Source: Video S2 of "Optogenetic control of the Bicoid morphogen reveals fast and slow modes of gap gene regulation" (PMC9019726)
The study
The authors fuse the transcription factor Bicoid (Bcd) to LEXY, which exports it from the nucleus in blue light and lets it return in the dark, and film transcription of gap genes in living Drosophila embryos. Embryos lack the normal head-to-tail cues and carry uniform Bcd-LEXY, so all positions should start alike.

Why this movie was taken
To test local light control of transcription. The text cites it for gt, Kr and kni MS2 reporters with matched Bcd-LEXY constructs; blue light (450 nm) is projected as a central stripe (40 x 150 µm in the gt example). Single greyscale panel, probably MCP-mNeonGreen, which binds MS2 RNA; bright dots are sites of active reporter transcription. Two-photon imaging (970 nm), maximum projection of 8 planes 1.1 µm apart. Scale bar 100 µm; clock in minutes, 0.3 in the first frame and 52.1 in the last. Unsure: which reporter is shown when; the file may join several clips, with the clock restarting. The frames do not mark the lit area.

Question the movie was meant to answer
Does local blue light change where and when reporter dots appear, and how do lit and unlit regions compare over time?

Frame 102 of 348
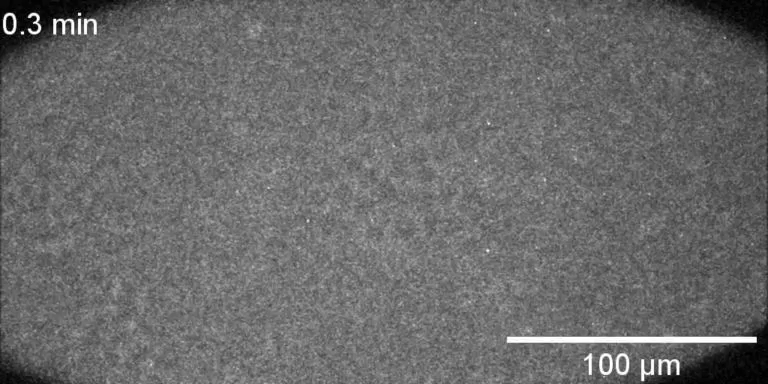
The embryo is a syncytium at this stage: thousands of nuclei lie just under its surface in shared cytoplasm, and each reads the local concentration of transcription factors. Normally Bicoid forms a gradient falling from the head end, and together with maternal cues and gap-gene cross-repression it sets where gt, Kr and kni are transcribed. Here the gradient is replaced by uniform Bcd-LEXY, so position should carry little information. Blue light uncovers LEXY's export signal, so nuclei in the lit stripe should hold little Bicoid, while their unlit neighbours keep it. MS2 loops in nascent reporter RNA gather the MCP coat protein, probably mNeonGreen-tagged, into a dot at each active locus.

The file opens with an hb reporter, a classic Bicoid target. Its unlit flanks fired from about 7 min, peaked at 12–16 min and faded to scattered sites by 45 min, beside a nearly silent central band. A title card then names this embryo's reporter as gt, under the same continuous central light.

At 0.3 min gt is almost silent. Diffuse, mostly unbound MCP fills the embryo, with only a few faint specks that may be noise or aggregates. No stripe or gap marks the lit region. Nuclei are not clearly resolved, so the embryo may be in or just past mitosis, when transcription stops, but this frame cannot establish its cycle.

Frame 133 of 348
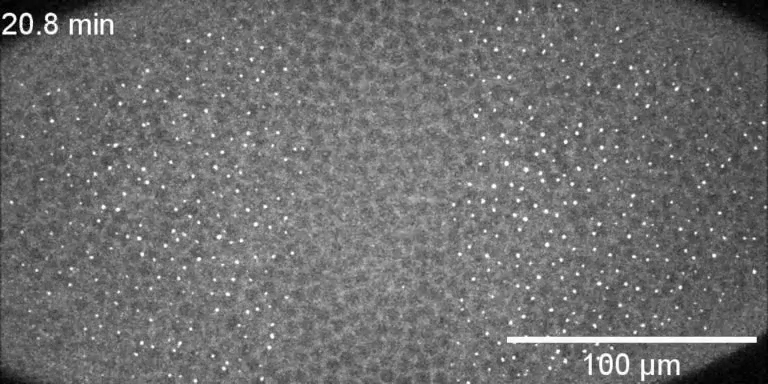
The nuclei have re-formed after mitosis, and those flanking the middle of the embryo have switched gt on, while a band of central nuclei stays almost silent. This supports the earlier suspicion of mitosis at 0.3 min. Nuclei, visible because they exclude most MCP, appear first toward the ends, by 3.6 min at one of them, and last in the middle, at about 6–8 min. The first few transcription sites show near one end by 6.3 min, more follow at both ends by 8–9 min, and the flanks fill by 14.2 min.

The central nuclei are present by 10.2 min yet mostly stay off, so late mitotic exit cannot explain their silence. The band is probably the lit stripe, where exported Bcd-LEXY cannot drive the locus. It narrows from roughly 120 µm to 65–70 µm as border nuclei activate later than distal ones. Much of that delay probably follows the wave of mitotic exit: in the study's Bcd-LEXY movie, nuclei refill from the ends inward, and the Bicoid-poor zone shrinks from about 110 to 63–65 µm within minutes, with an edge only about 9 µm, or one to two nuclei, wide.

By 20.8 min, sites toward both ends look weaker than at 14–17 min, possibly early gap-gene repression.

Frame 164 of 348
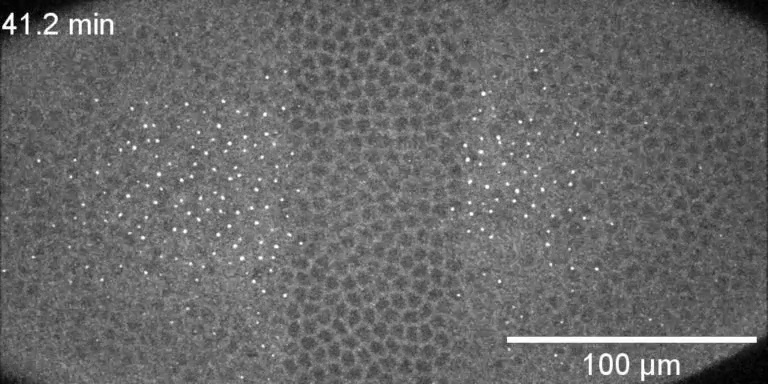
Unlit nuclei are now diverging from one another: sites far from the central band fall silent, while those beside it keep transcribing. No mitosis is visible, and the long interphase fits cycle 14. Sites weaken across both flanks by 27.4 min, then partly recover from 30–35 min, most steadily next to the band. By 41.2 min activity is mostly confined to two unequal domains, roughly 70–80 µm and 50 µm wide. Distal nuclei remain visible without dots, so their silence is not just loss from view. Both domains also retreat from the lateral edges, although silent nuclei in the central band stay sharp out to those edges, so curvature alone is unlikely to explain it.

The central band stays off at about 65–70 µm, consistent with continued Bicoid export. Its MCP-excluding nuclei grow more distinct, perhaps because they contain little MCP-bound reporter RNA.

Bicoid retention alone no longer predicts activity. A graded Bicoid level is an unlikely cause: in the study's matched Bcd-LEXY movie, nuclear Bicoid is nearly level outside the dark band, beyond an edge about 10 µm wide. Repressors accumulating away from the band, or leftover positional differences, remain possible, but no repressor is imaged.

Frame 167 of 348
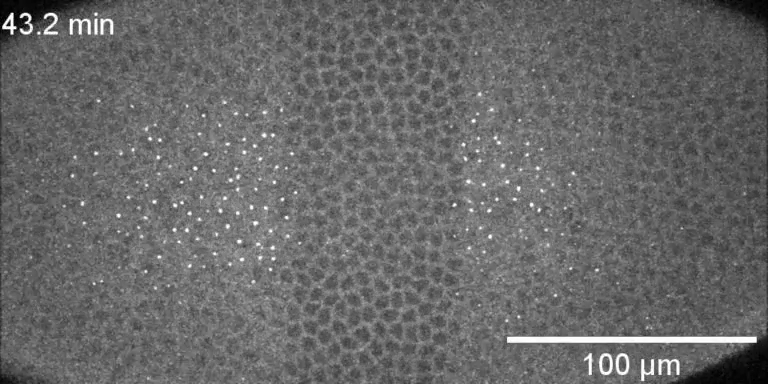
The nuclei beside the central band keep transcribing gt, and the two-domain pattern has largely settled. About nine in ten loci stay lit from one frame to the next, brightening or dimming individually, so activity is sustained within nuclei. Because each dot sums polymerases spread along the gene, and a transcript takes minutes to complete, a dot's brightness lags changes in initiation.

The main loss is at the margins. Scattered distal sites fade, and the larger domain thins along its lateral edges, while the core and the borders with the band hold. Nuclei remain faintly visible where dots disappear, and band nuclei just as far to the side stay sharp, so some loci are probably switching off rather than curving out of view.

The silent band neither fills nor widens, and activity falls off there within about one or two nuclei. That fits continued Bicoid export, while the slow distal trimming fits gap repressors accumulating, though neither protein is seen here.

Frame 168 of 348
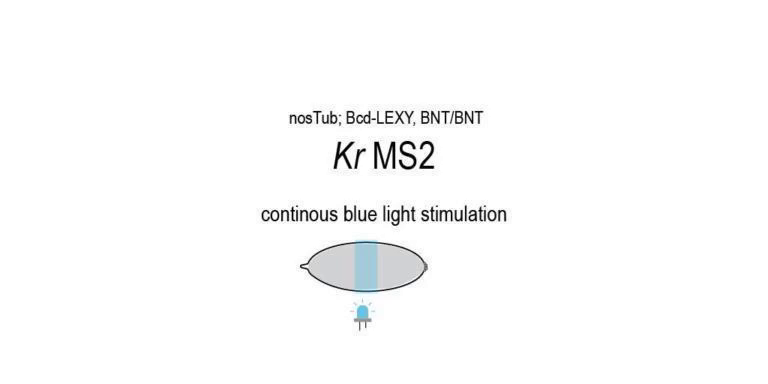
The gt record ends here at 43.2 min with its two flanking domains still transcribing and its central band silent, so the dots vanish because the clip changes, not because loci switch off. The next embryo carries a Kr MS2 reporter, with a central stripe lit continuously. BNT probably means that maternal bicoid, nanos and torso-like are missing, and nosTub drives the even Bcd-LEXY supply.

Kr makes a sharper test of the repression idea. In wild-type embryos, Kr occupies the middle of the body: low Bicoid permits or aids its transcription, whereas high Bicoid restricts it indirectly through Hunchback and Giant. When light inactivates Bicoid in otherwise normally patterned embryos, the Kr band shifts toward the head (PMC5515579). Exporting Bicoid could therefore silence lit nuclei if Kr needs it as an activator, or switch Kr on there if the main effect is to relieve repression. No Kr transcription is visible yet, so this remains a prediction.

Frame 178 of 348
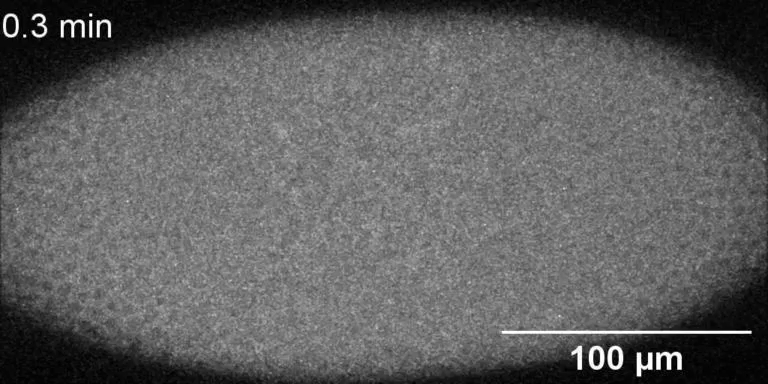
The Kr embryo starts from a transcriptionally silent state: reporter loci show no convincing activity anywhere at 0.3 min. MCP is spread almost evenly through the cytoplasm, and the few isolated specks look more like noise or aggregates than a field of active loci. Most nuclei cannot be told apart, with only a hint of MCP-poor spots near one end, so the embryo is probably in mitosis or just leaving it, as the gt embryo appeared to be.

If so, the light pattern has yet to take hold in this cycle. In the study's Bcd-LEXY movie, no Bicoid-filled nuclei are visible at the same mitotic stage. Without a closed nucleus, export cannot set lit and unlit regions apart; the difference should build as nuclei re-form, with Bcd-LEXY accumulating only outside the stripe.

The middle and flanks look alike, so this is a baseline: it cannot yet say whether losing Bicoid silences Kr or relieves its repression.

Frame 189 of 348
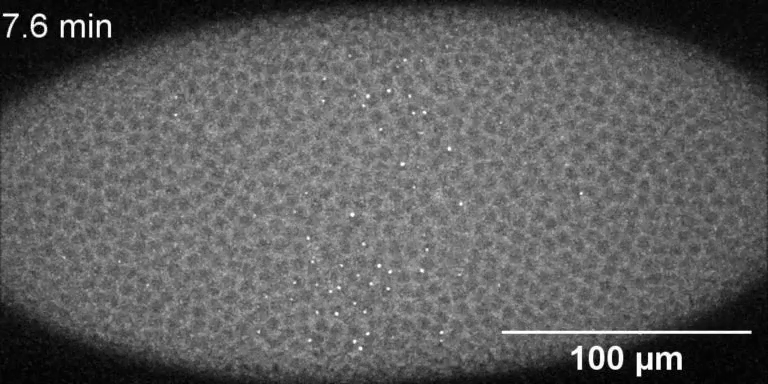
Kr switches on where the light should fall, the reverse of gt. A few loci fire at 5.0 min, about 15–20 by 6.3 min and several dozen by 7.6 min, nearly all within a central band about 80 µm wide. Most nuclei there are still off, as expected if each locus starts independently. The flanks hold only rare sites, though one persists from 5.0 to 7.6 min, so Kr is not absolutely blocked there.

Nuclei re-formed from both ends inward, confirming mitotic exit. The central nuclei, among the last to appear, lead in transcription, so a head start cannot explain the pattern.

Probably Bicoid export relieves repression, and other activators suffice for Kr. In the study's Bcd-LEXY movie, lit nuclei are Bicoid-poor from the moment they re-form, so the light difference is already in place when Kr starts. Onset within minutes still leaves little time to clear long-lived repressors such as Hunchback; lower repression carried over, or residual Bicoid in lit nuclei, could contribute. None of these proteins is imaged here.

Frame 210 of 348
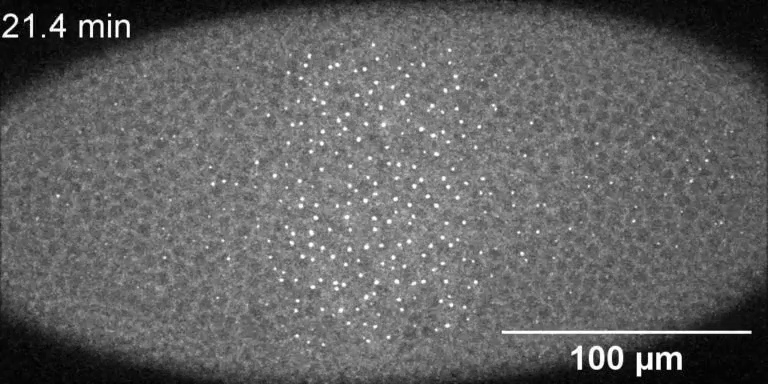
Nuclei in the central band have nearly all recruited Kr transcription, and the light-defined domain now holds. Recruitment is fast from 7.6 to about 14 min, as bright loci fill gaps between the first ones, then slows to a plateau; the band is about 80–85 µm wide from 15 to 21.4 min, including weaker sites at its borders. Most central nuclei can therefore activate Kr, and the early scatter reflected staggered onset.

Unlit nuclei respond weakly. Dim, sparse sites spread through both flanks from 10 to 17 min, most noticeably near one end, and many are fainter by 21.4 min. Probably Kr's other activators work everywhere, while Bicoid-dependent repressors such as Hunchback or Giant limit initiation where Bicoid remains and tighten as they accumulate.

Nuclei in the band blend into the cytoplasm, while flanking nuclei still exclude MCP. Reporter RNA probably holds MCP in transcribing nuclei, which supports the reading of the gt embryo's dark, silent nuclei.

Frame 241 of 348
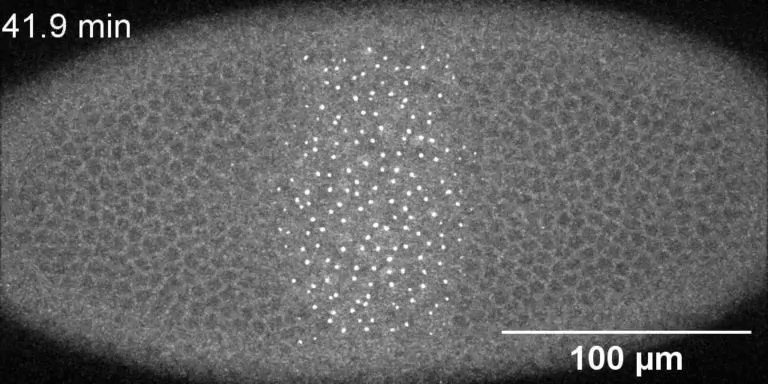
Kr transcription resolves into a nearly all-or-none pattern: unlit nuclei shut down while the central domain keeps firing. Most weak flank sites disappear between 21.4 and 28.1 min, a few linger at 31.4 min, and almost none remain from 35 min. Bleaching cannot explain this, because central loci stay bright. Flank loci were therefore first permissive and then silenced, as expected if Bicoid-driven repressors such as Giant or Hunchback build up where Bicoid remains. Kr protein made in the band may in turn repress giant there, as in wild type, helping to hold the boundary; neither protein is imaged.

The band's edges sharpen as outlying sites drop out, trimming the domain from about 85 to 70 µm, with dimmer loci in the last one or two nuclei. Flanking nuclei, now without dots, stay clearly MCP-poor. One MCP-poor nucleus also shows inside the band at about 31–40 min, with only weak or intermittent sites at its edge. It hints that MCP retention follows each nucleus's recent transcription rather than illumination, but one nucleus is thin evidence.

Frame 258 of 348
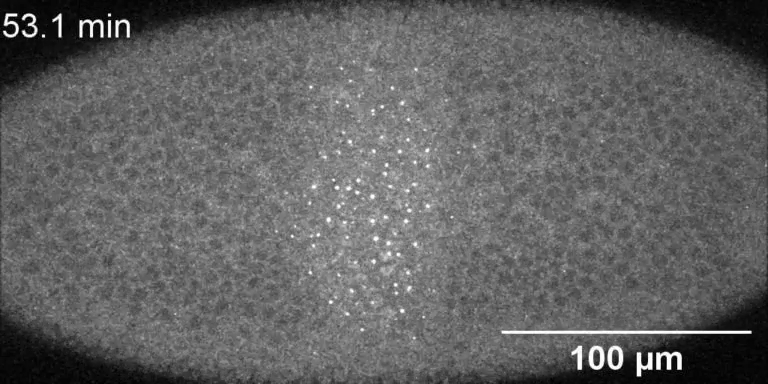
The central nuclei are now winding down Kr transcription, after holding it for over half an hour. Most loci stay bright until about 46 min. Border and lateral sites then thin out, and from 49 to 53 min loci also drop out within the core, leaving somewhat over half as many, many of them dimmer. The active domain shrinks from about 70 to 50 µm, while the flanks stay nearly silent.

If this is cycle 14, the embryo is nearing gastrulation, when gap-gene transcription declines in wild type. Fading activator input or late repression could therefore be stopping initiation, with dots disappearing as the last polymerases finish. The shutdown does not need the flanks to change, and nothing shows that Bicoid export has failed.

Nuclear outlines also blur, so nuclei shifting in depth may exaggerate the loss, but bright loci persist beside vanished ones. Diffuse MCP remains raised across the former band, probably bound to reporter RNA that outlasts its transcription.

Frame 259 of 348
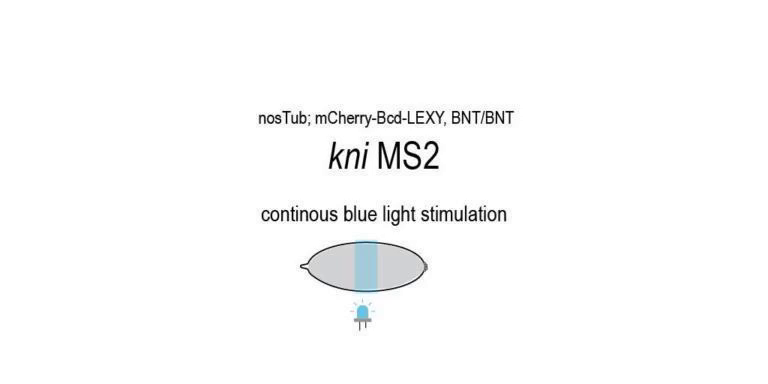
The Kr record ends at 53.1 min with over half its central loci still transcribing, so the full shutdown of that domain is never seen. The next embryo carries a kni MS2 reporter in the same background, with uniform mCherry-tagged Bcd-LEXY and a continuously lit central stripe.

In wild type, kni is transcribed behind the Kr domain, where Bicoid is scarce, and in a patch at the head. When light inactivates Bicoid in otherwise normally patterned embryos, the head patch is lost but the posterior domain stays (PMC5515579). Hunchback strongly represses kni, and Giant and Tailless set limits. If kni here depends mainly on Bicoid activation, lit nuclei should stay silent. If Bicoid's net effect is repressive, directly or through Hunchback, lit nuclei should switch on. Timing will help: a direct effect should appear within minutes, whereas repression through newly made gap proteins should build slowly, as it seemed to in the Kr flanks. No kni activity is visible yet.

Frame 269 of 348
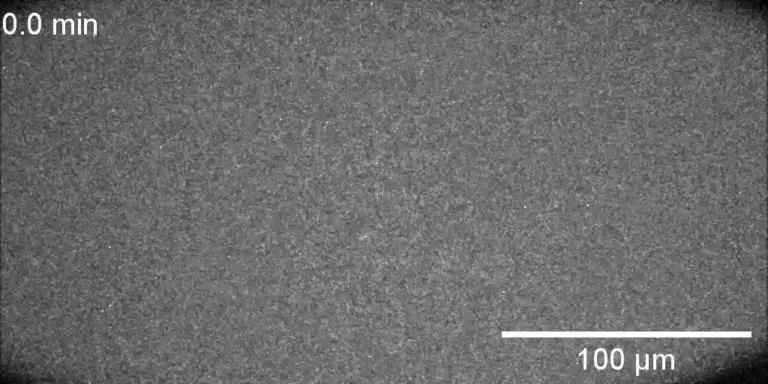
The kni embryo also starts silent: loci show no convincing activity anywhere at 0.0 min. MCP is spread evenly through the shared cytoplasm, and the few scattered specks neither cluster in the middle nor look different from noise or aggregates, though the grainy signal could hide very weak sites. No nuclei can be made out as MCP-poor discs, so this embryo is probably also in or near mitosis. Lit and unlit regions look alike, which makes this a baseline rather than a response.

The genetic background adds a complication for kni. Nanos normally represses maternal hunchback RNA at the posterior (PMC5877865), so without it Hunchback should be made throughout the embryo and could repress kni even where light exports Bicoid. It could also help explain Kr firing in lit nuclei, because low Hunchback can support Kr. Bicoid exported to the cytoplasm might still block caudal translation (PMC2664923), limiting kni's other activator. Silence in the stripe would therefore not by itself prove a direct need for Bicoid.

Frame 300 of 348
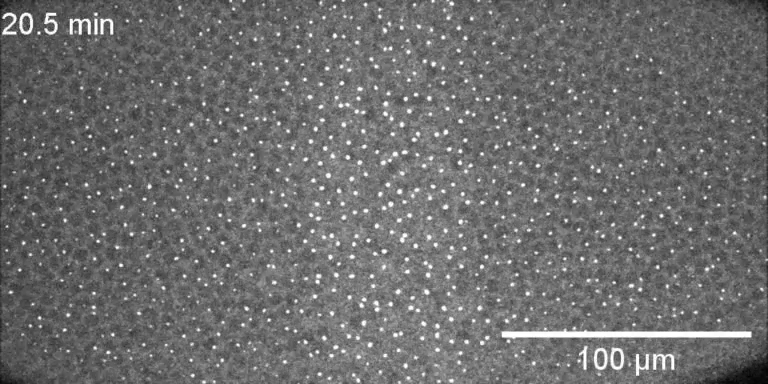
Lit nuclei switch kni on first and most strongly, so the locus does not need full nuclear Bicoid to start. Nuclei have re-formed across the embryo by 6.6 min, with the central ones no clearer than the rest, so an earlier mitotic exit is unlikely to give the stripe its lead. The first central loci fire at 7–8 min, many more by 10.6 min in a band about 60–65 µm wide, and by 13.9 min most nuclei there are active.

Unlike the Kr flanks, which stayed sparse, the kni flanks are recruited steadily: rare sites at 10.6 min become widespread, though dimmer, by 17–20 min. Unlit nuclei that keep Bicoid are thus delayed and weaker, but not blocked.

Enhancer use probably explains much of this. In the study's matched clips, a kni reporter lacking the proximal enhancer fires almost only in the lit band, whereas one lacking the distal enhancer fires alike in lit and unlit nuclei. The flanks here may therefore run mainly on the proximal enhancer, while light releases the distal one, perhaps from Bicoid-driven repressors such as Hunchback. That does not by itself explain the flanks' delay, and no repressor is imaged. Maternal Hunchback, raised earlier as a possible block, evidently does not silence lit nuclei.

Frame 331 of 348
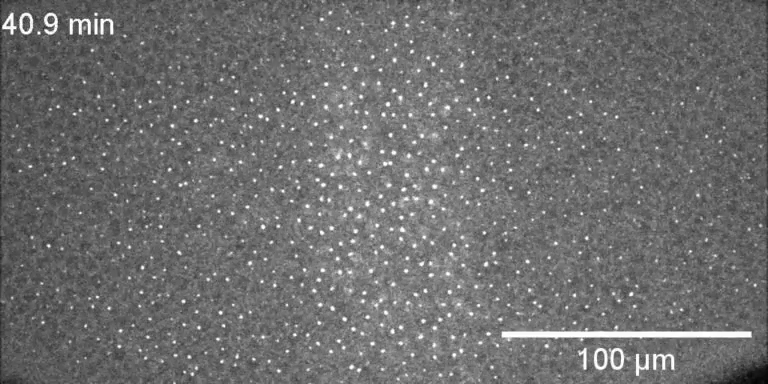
Lit nuclei sustain kni transcription while unlit nuclei keep a weaker version of it, so the light changes kni output by degree rather than all-or-none. Sites dim across the embryo from 20.5 to about 27 min; their numbers then recover by 34–36 min in the band and in both flanks, although band loci regain only part of their brightness. Because both regions dip, the cause is probably shared rather than failed Bicoid export. Nuclei shifting in depth may contribute, but the band of the study's reporter lacking the proximal enhancer shows a similar dip while its nuclei stay in plain view, which favours a genuine lull.

From about 38 min the distal flanks thin, more at one end than the other, while the band's numbers barely change. Kr flanks were almost silent by 35 min, so retained Bicoid and any repressors it induces restrain kni less completely. The unequal flanks may reflect leftover positional differences or embryo curvature.

Diffuse MCP stays raised across the band, with small hazy patches from about 30 min, probably on accumulated reporter RNA. The gt embryo's silent band showed no such rise, which argues against light alone.

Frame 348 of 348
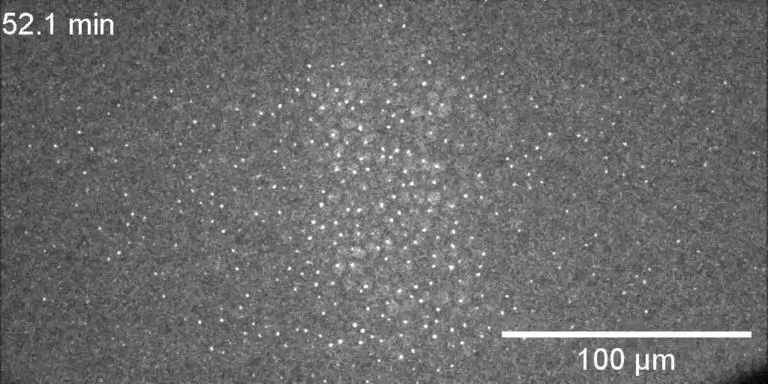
Unlit nuclei lose kni transcription faster than lit ones as activity winds down across the embryo. The flanks thin steadily from 41 min and by 52.1 min keep about two-fifths of their sites, scattered and mostly dim. The central band, still about 65 µm wide, keeps about two-thirds and holds the densest and brightest loci, though some inside it dim or vanish. Around 46 min sites rise briefly in every region at once, more like a shared imaging shift than a rally of the flanks. As with Kr, the decline reaches lit nuclei late, so a shared cause is likely: probably waning initiation as gastrulation nears, with nuclei shifting in depth perhaps adding to it.

Hazy MCP in the band gathers into patches about the size of nuclei, several with no bright dot, as if finished reporter RNA stays in or around nuclei after firing weakens.

Across the clips, local light silences hb and gt, which probably need Bicoid, but favours Kr and kni, which Bicoid restrains. The study's whole-embryo comparison agrees, reporting higher Kr and kni expression in constant light than in the dark. For kni the study's clips place the light response mainly on the distal enhancer. Without repressor imaging, whether the restraint runs through other gap proteins remains inferred.

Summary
Fly embryo nuclei share one cytoplasm, and each reads the transcription factors it holds. Bcd-LEXY is supplied uniformly, and blue light should export it from nuclei in a central stripe. MCP dots mark loci making MS2 RNA. The file joins four embryos (hb, gt, Kr, kni), each almost silent at first, and those followed closely are probably in or near mitosis.

The hb flanks fired from about 7 min beside a nearly silent central band, then faded by 45 min. Flanking gt nuclei fired by 14 min while a central band stayed off. Distal gt sites then faded, leaving two domains beside the band by 41 min. Kr started centrally at 5–8 min and filled a band about 80–85 µm wide by 15–20 min. Weak flank sites were almost gone by 35 min, and central loci declined after 46 min. Kni fired centrally from 7–8 min and spread more weakly to the flanks by 17–20 min. By 52.1 min both regions had declined, the center least.

Probably hb and gt need Bicoid, while Bicoid restrains Kr and kni, perhaps through other gap proteins.

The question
Yes for place and timing; the mechanism is less certain. Central and flanking nuclei start alike (frames 102, 178, 269) and then diverge, in a direction that depends on the gene. The gt reporter stays off centrally and fires beside the band (133–167), as hb does (12–91). Kr fires centrally and becomes almost silent in the flanks (189–241). Kni fires earlier and more strongly centrally, with delayed, weaker flanks (300–348). Title cards name each reporter and confirm continuous central illumination (1, 92, 168, 259).

This file does not mark the lit area, show Bicoid or gap proteins, or include an unlit control, and each reporter is represented by one embryo. The study's other material fills part of the gap: its Bcd-LEXY movie shows a sharp Bicoid-poor band under the same stripe and none without light, and its supplement reports higher Kr and kni expression in constant light than in the dark. Light-driven Bicoid export is therefore the likely cause; the steps after it are inferred.

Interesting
First, the response bands exceed the 40 µm stripe given for gt. In the Bcd-LEXY movie the Bicoid-poor band is 63–65 µm wide with edges of only about 10 µm, close to the silent gt band (65–70 µm) and the kni band (about 65 µm). So the zone of export itself is probably wider than stated; Kr alone first spreads to about 85 µm, then shrinks to 50 µm. Varying stripe width and intensity while imaging Bcd-LEXY and Kr together would test what sets Kr's border.

Second, distal nuclei lost gt while those bordering the band kept it, although the Bcd-LEXY movie shows nearly level Bicoid outside the band. A Bicoid gradient is therefore an unlikely cause; repressors accumulating away from the band or leftover positional cues are possible. The loss is clear and the mechanism uncertain. Co-imaging gap proteins, or repeating the experiment without Kr or hunchback, would help.

Third, kni's two enhancers respond differently. In the study's matched clips, the reporter lacking the proximal enhancer fires almost only in lit nuclei, while the one lacking the distal enhancer ignores light. Kni's weaker flanks may thus run on the proximal enhancer. Mutating repressor sites in the distal enhancer would test which factor holds it off.

